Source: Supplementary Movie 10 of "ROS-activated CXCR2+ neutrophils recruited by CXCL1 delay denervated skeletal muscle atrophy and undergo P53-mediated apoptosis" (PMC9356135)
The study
The authors cut the sciatic nerve of one hind leg in mice, which denervates the gastrocnemius muscle without wounding it directly, and ask whether neutrophils are present in that muscle and what they do there. Part of the work is imaging of the exposed muscle in living mice under isoflurane, with a spinning-disk confocal microscope.

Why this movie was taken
It belongs to a series on the muscle's blood vessels at set times from 0 h to 14 days after denervation. This one is labelled Den(3h), 3 h after nerve transection. Green is FITC-albumin, a fluorescent tracer given intravenously after denervation to assess vessel patency and permeability. It is a single panel showing only green; no neutrophil or vessel-wall marker is evident in the frames supplied. The mouse is probably wild-type C57BL/6, but the genotype is not stated for this movie. Scale bar 10 µm. The frame interval and total duration are not given, and no running clock is printed.

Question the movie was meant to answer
How is the albumin tracer distributed in and around the muscle's blood vessels 3 h after denervation, and does this change during the recording?

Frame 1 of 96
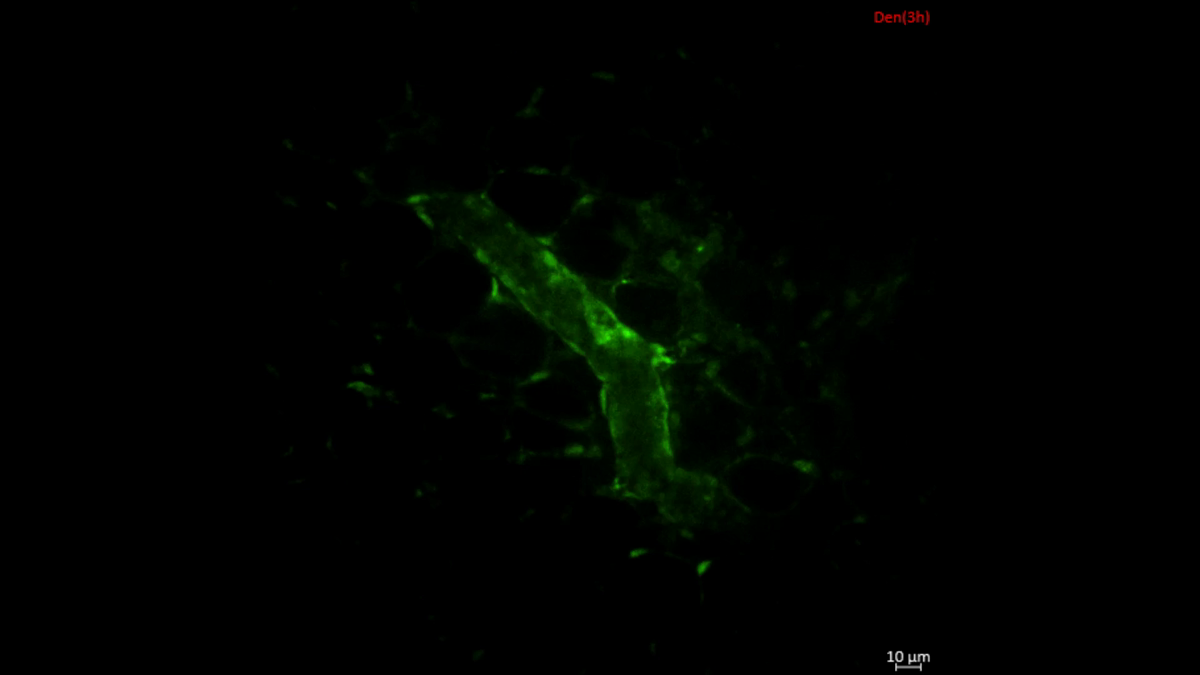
A blood vessel about 25 µm wide carries plasma through the exposed tissue of the denervated gastrocnemius, probably as a venule given its calibre and slightly irregular outline, although no wall marker confirms this. Dark rounded profiles beside it, about 30 µm across and outlined by faint tracer, are more likely fat cells around the vessel than muscle fibres, because in this study's 6 h movie the fibres run as long parallel bands. Capillaries and thin interstitial space separate them. Endothelium normally holds most albumin in the plasma, letting only a little cross by vesicular transport or between cells. In other tissues, inflammation loosens venular junctions and adhering leukocytes can add to the leak. Cutting the sciatic nerve leaves this muscle unwounded, so the movie asks whether losing the nerve alters its vessels within 3 h.

FITC-albumin fills the lumen only dimly, showing that tracer has reached this segment, but one frame cannot show flow. The vessel margins hold more tracer than the lumen, in a thin broken rim and in patches, one surrounding a dark oval that is already crossed by a fainter band and could be an unlabelled nucleus. Endothelial or perivascular cells have probably taken up albumin there, though tracer trapped in the wall would look similar. Tracer also lies in small bodies among the dark profiles, either in capillaries or in interstitial cells. No broad cloud surrounds the vessel, so massive leakage is not evident, but a slower leak remains possible.

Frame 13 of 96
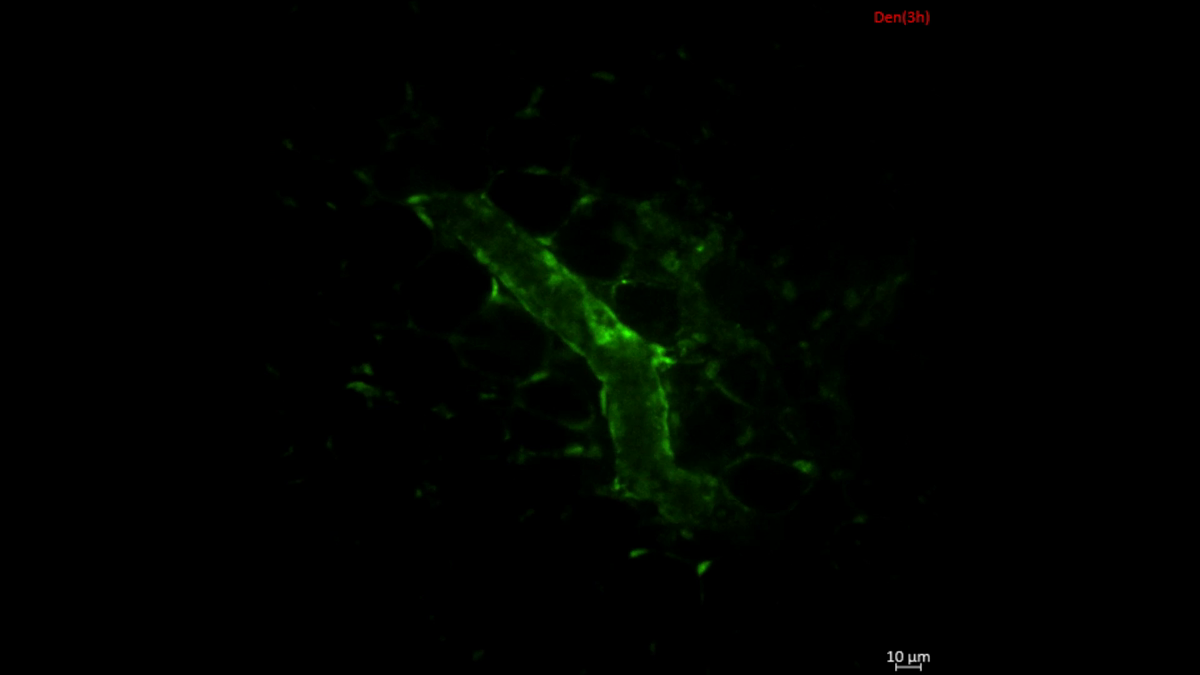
The endothelium is still keeping any albumin leak too small or too slow to see here: no cloud of FITC-albumin builds up beside the vessel, and the neighbouring dark profiles stay dark. Because the frame interval is unknown, this cannot be turned into a leak rate.

The tracer-rich patches keep their places along the wall, including the one around the dark oval, so they are not carried in flowing plasma. This fits albumin taken up by resident endothelial or perivascular cells, or trapped in the wall, and argues against a rolling leukocyte, though not against a firmly adherent one. The small bodies between the profiles also stay put.

The lumen behaves differently. Below the bend its dim tracer rises and falls by several percent from frame to frame, while the wall beside it varies by only about 1%. Blood is therefore probably moving, with changing proportions of plasma and albumin-excluding red cells, but no single cell can be followed and neither speed nor direction is shown.

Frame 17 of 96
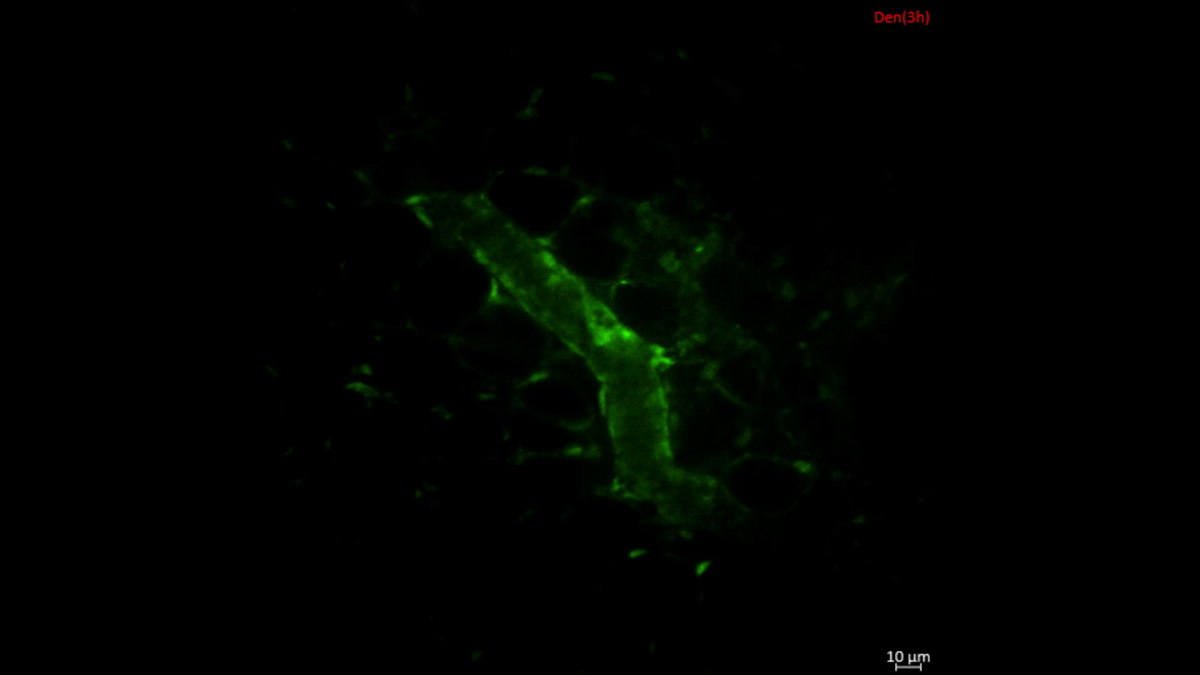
The vessel wall and surrounding tissue hold the albumin tracer much as before, with no visible leak developing. FITC-albumin does not spread outward from the tracer-rich patches, including the irregular cluster at the bend where fine processes reach into the tissue, so that cluster is not behaving like a point where plasma is pouring out. It is more likely a perivascular cell, or the mouth of a small side vessel, that holds tracer.

The wall patch around the dark oval keeps its tapered outline, its position and the fainter band across its dark space, which still fits a resident cell excluding tracer from its nucleus or vacuoles, though an unstained adherent leukocyte is not ruled out. In the last frame the rim and nearby bodies soften together, as expected of a slight focal shift. The lumen below the bend rises and falls by up to about a fifth without emptying or filling for good, which suits passing mixtures of plasma and red cells; speed and direction remain unresolved.

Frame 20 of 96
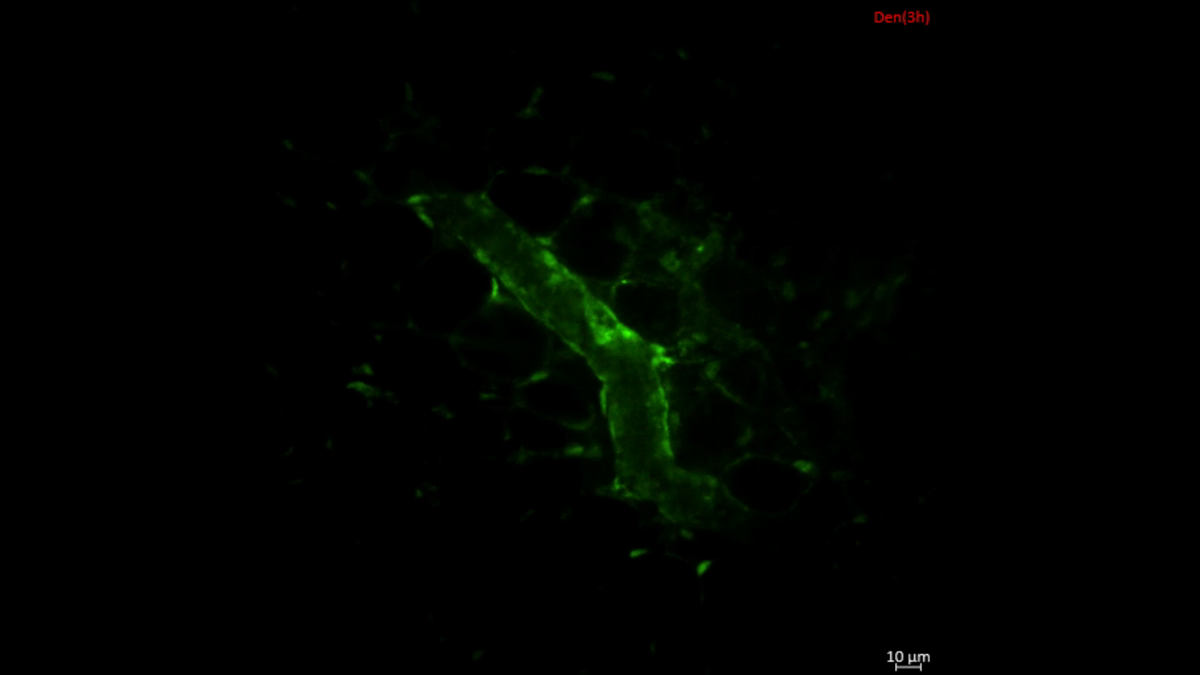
The vessel still shows no measurable leak: FITC-albumin stays in the wall and its patches, and the tissue alongside does not brighten. The wall and nearby small bodies sharpen together within a frame or two, as expected if the muscle returns to focus. The lumen below the bend dims by about a fifth, partly after the wall has already sharpened, so changing plasma and red-cell content explains some of that loss better than focus alone.

The sharper view shows a thin albumin-rich layer along the wall, distinct from the lumen. Endothelial uptake or trapping beneath the endothelium could produce it. Plasma tracer may look dim partly because red cells exclude albumin and fill much of the lumen, though none is resolved.

The dark oval in the wall patch remains broken into smaller dark spots through the change of focus. The cell may contain several albumin-free compartments, such as vacuoles or nuclear lobes, although a different optical section through one nucleus could also look this way. It has not moved, and its identity remains open.

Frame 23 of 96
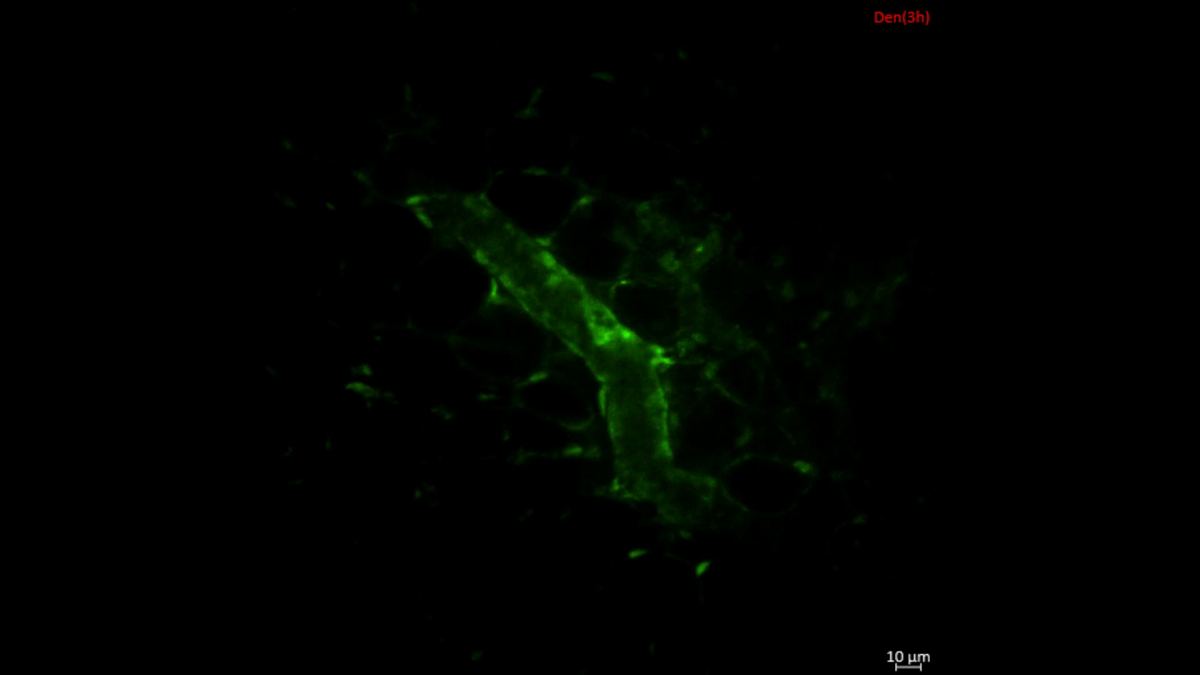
The vessel and its albumin distribution did not visibly change over this short interval. The wall still holds more FITC-albumin than the lumen, and no tracer builds up in the adjoining tissue, so any leak remains below what this view can show. The wall layer and the processes of the cluster at the bend look slightly softer again, as do bodies out in the tissue, so this is probably focus rather than albumin leaving the wall.

The patch with the dark oval keeps its place, and its separate dark spots persist through the softening. That gives modest support to real internal structure, such as vacuoles or a lobed or folded nucleus in a cell that has taken up albumin, though a group of closely packed cell processes could look alike. A lobed outline alone would not identify a neutrophil, and the patch shows no crawling that would point to one.

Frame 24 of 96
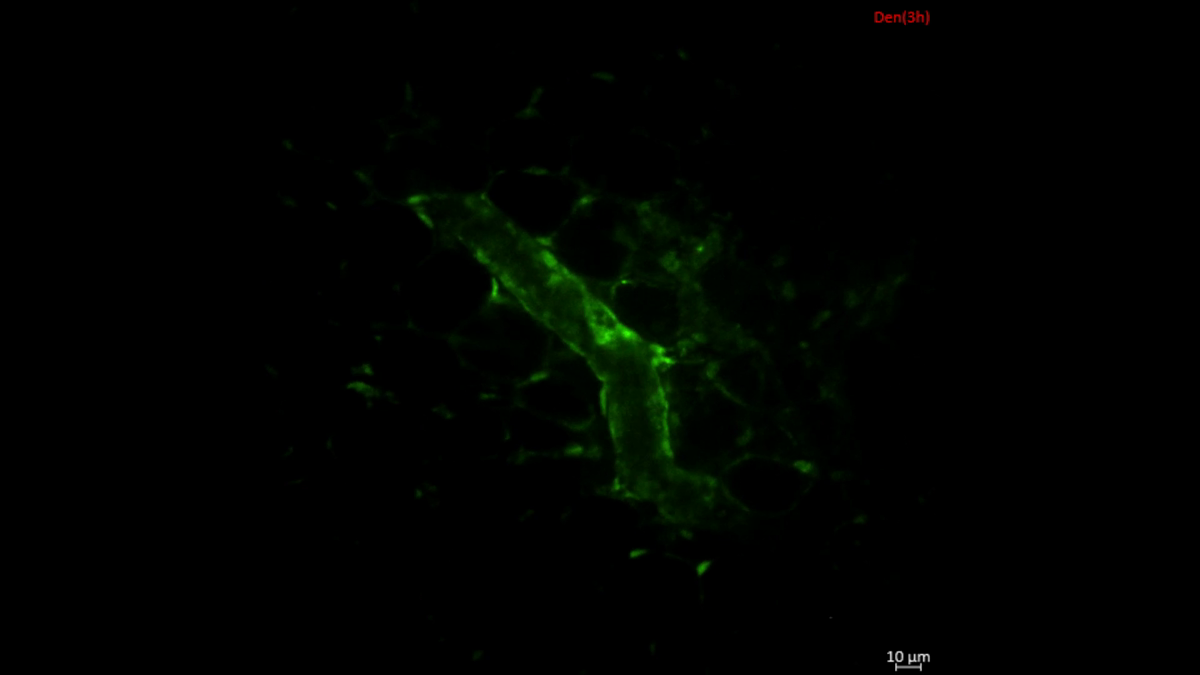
The vessel wall shows no real change in albumin handling over this single frame step: the tissue alongside stays dark and every tracer-rich patch keeps its place. The wall layer sharpens, returning to roughly the frame 20 appearance. Albumin leaving and re-entering the wall would be unlikely to reverse like this in step with nearby tissue bodies, so the muscle is probably shifting slightly through focus, perhaps with breathing.

The lumen does change: below the bend it loses about a fifth of its FITC-albumin signal in this one step, to the lowest level so far, and the oblique limb dims slightly too. Blurred light from the wall does not explain so large a drop, because earlier softenings of the wall did not raise the lumen consistently. A denser passage of red cells, which exclude albumin, is more likely. Below the bend, the wall's inner side again shows a broader, finely mottled zone. This could be endothelium seen obliquely with albumin in vesicles, though uneven trapping would look similar. The dark spots in the oval patch persist, leaving that cell's identity open.

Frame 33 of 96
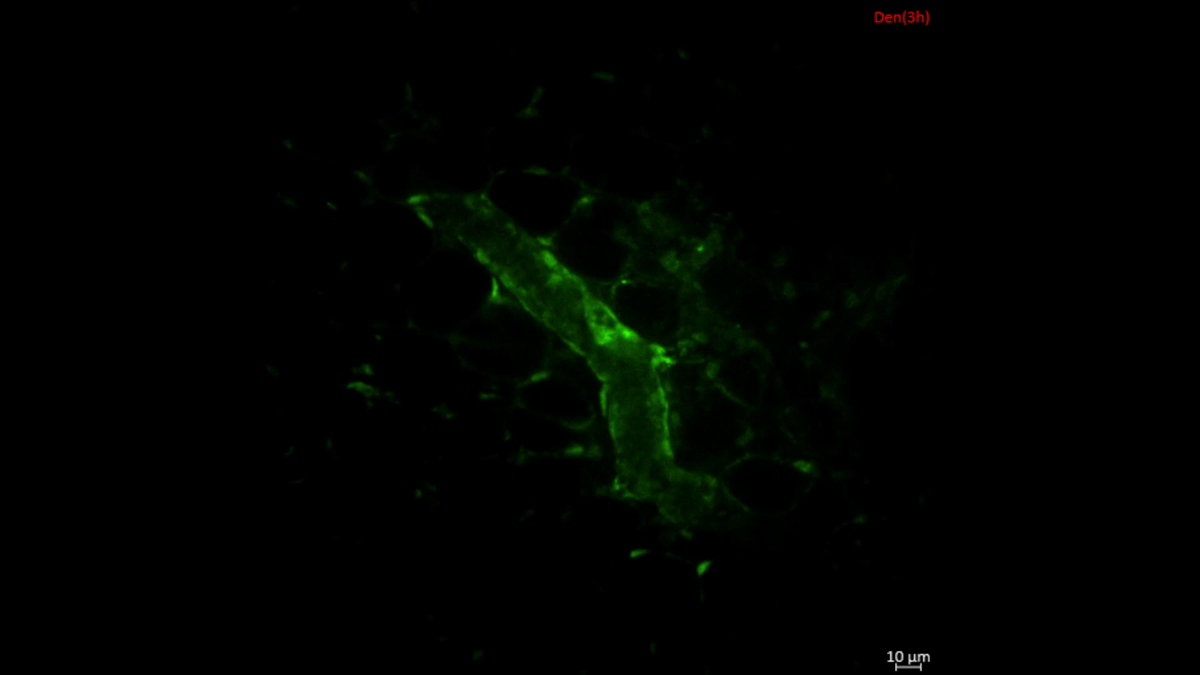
The vessel continues to hold its albumin without a visible leak: over these nine frames no FITC-albumin collects beside the wall, and the neighbouring dark profiles stay dark. The tracer-rich patches, the cluster at the bend and the small bodies in the tissue all keep their shapes and places, as expected of resident cells or trapped albumin. The dark spots in the oval patch also persist, but the patch neither crawls nor changes outline, so its identity is no clearer.

The lumen below the bend regains its earlier tracer level, mostly within a frame or two of frame 24, while the wall stays nearly constant. Such a quick, complete recovery suits changing proportions of plasma and red cells, which exclude albumin, and not new tracer arriving. It adds to the evidence that blood is moving here, without showing its speed or direction.

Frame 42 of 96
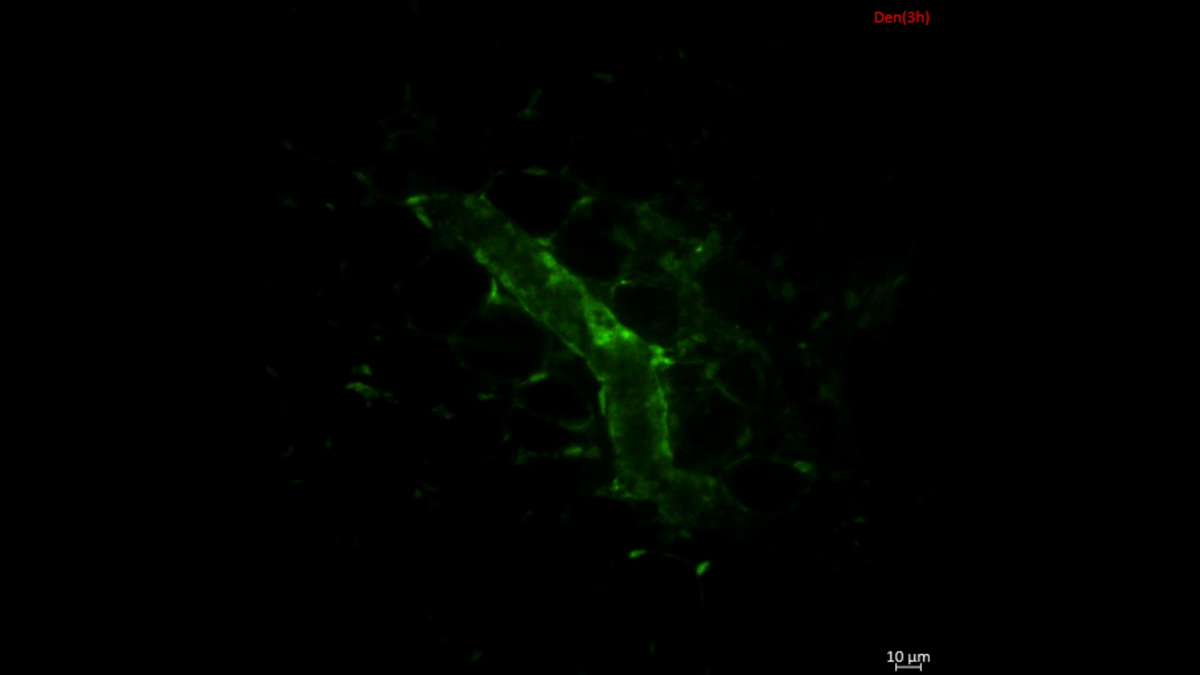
The vessel is still holding back its albumin: over these nine frames no FITC-albumin builds up beside the wall or around the cluster at the bend, and the neighbouring dark profiles stay dark. The lumen does not go on brightening after frame 33 and drifts slightly lower below the bend, so there is no sign of fresh tracer arriving.

The wall layer softens at frame 36, recovers, then softens again at frame 42, while the wall and nearby tissue bodies shift together by about a quarter of a micrometre. The same brief shift has returned every six frames or so since early in the recording. That regular, reversible movement fits the living muscle moving with breathing, and not a change in endothelial uptake or vessel calibre.

In the oval patch, the dark spots partly blend as the focus softens, but the patch keeps its tapered outline and its place in the wall. A resident cell that has taken up albumin still fits best, although a stationary leukocyte cannot be excluded. Flow speed and direction remain unresolved.

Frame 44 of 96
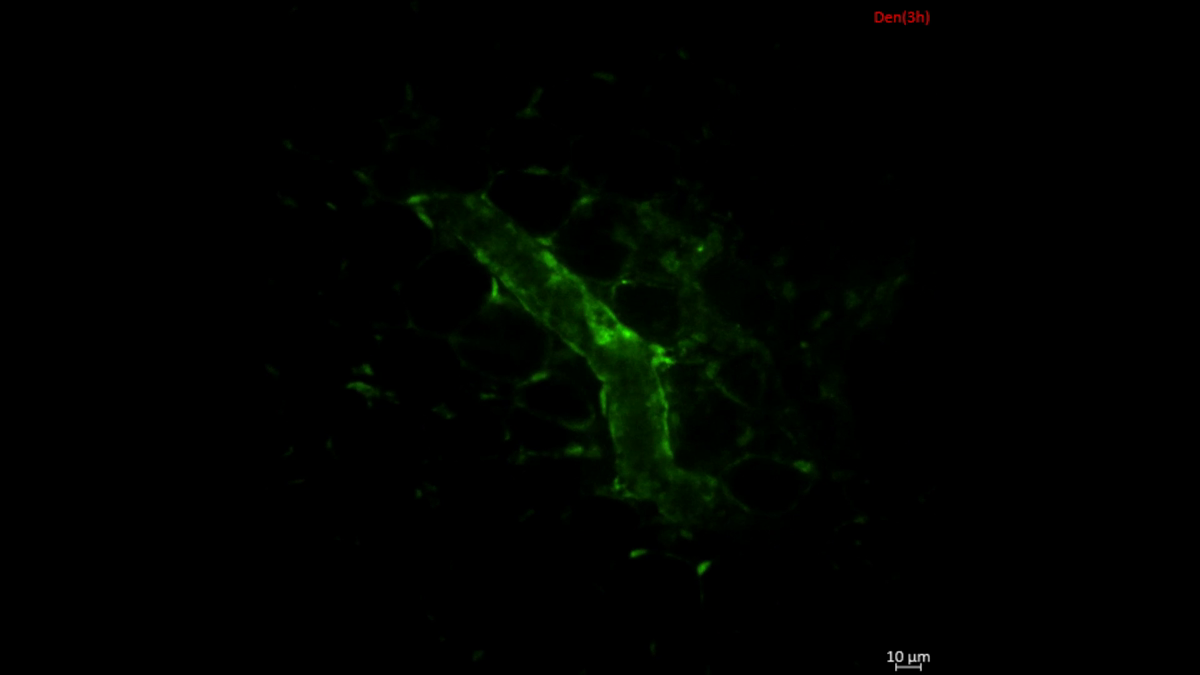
The vessel did not visibly change how it handles albumin over these two frames: the tissue beside the wall stays as dark as before, and the tracer-rich patches keep their places. The wall regains its thin, crisp FITC-albumin layer as nearby tissue bodies sharpen too, so the muscle has probably drifted back into focus, repeating the earlier cycle.

In the oval patch, the dark spots that blended at frame 42 separate again, with thin albumin-containing bridges between them. Their return supports real internal structure, probably vacuoles or a folded nucleus, without identifying the cell.

Upstream or downstream of the bend (flow direction is unknown), the oblique limb now looks more mottled, with faint strands just inside the wall. These could be endothelium cut at a glancing angle or plasma between red cells; two frames cannot separate these, so flow remains unresolved.

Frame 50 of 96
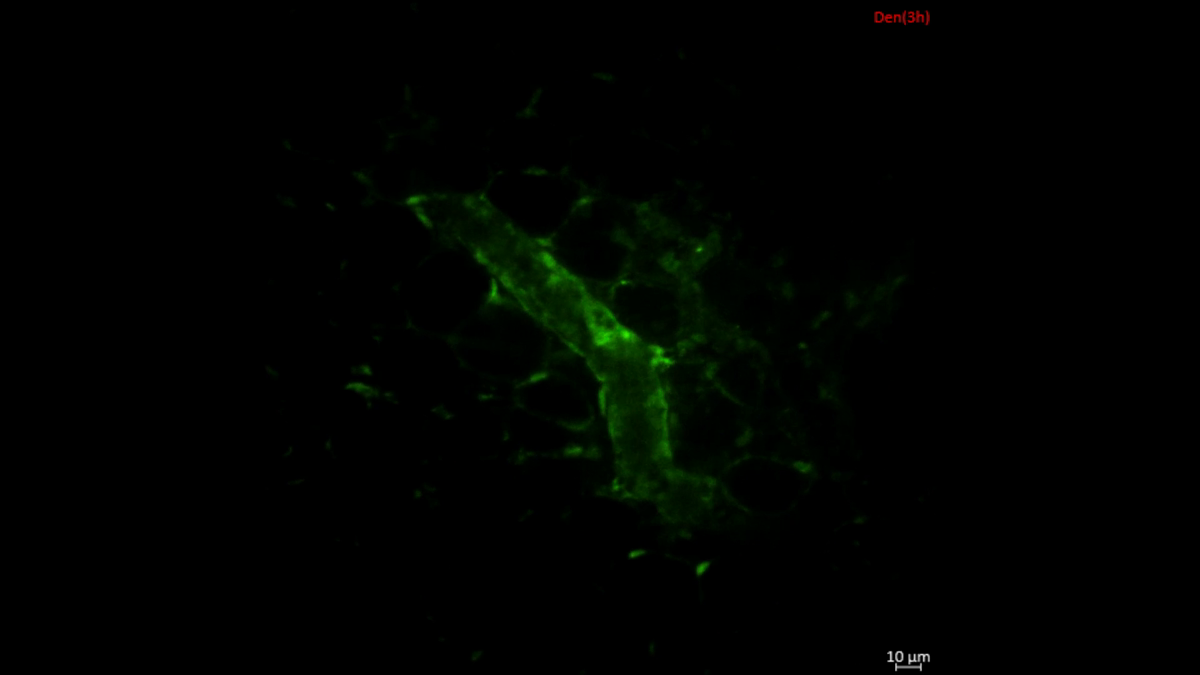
A small body that excludes albumin appears in the lumen of the oblique limb at frame 45, about 5 µm across with roughly half the tracer of the plasma around it. It stays there through frame 50, moving only about 1 to 2 µm. Freely flowing cells would not linger, so this is probably a blood cell held at the wall above or below the plane. A leukocyte fits, but without a cell marker a red cell or clump is possible, and its arrival alone does not implicate denervation.

No leak accompanies it: FITC-albumin does not gather beside the wall or around the cluster at the bend, and the neighbouring dark profiles stay dark. The wall layer stays crisp through most of the interval, then blurs in the last frame as the tissue bodies shift with it, again fitting muscle movement. Below the bend, the thin wall line fades while the mottled patch on its inner side looks broader, as expected if endothelium holding albumin curves through the focal plane. The oval patch keeps its place as its dark spots blur.

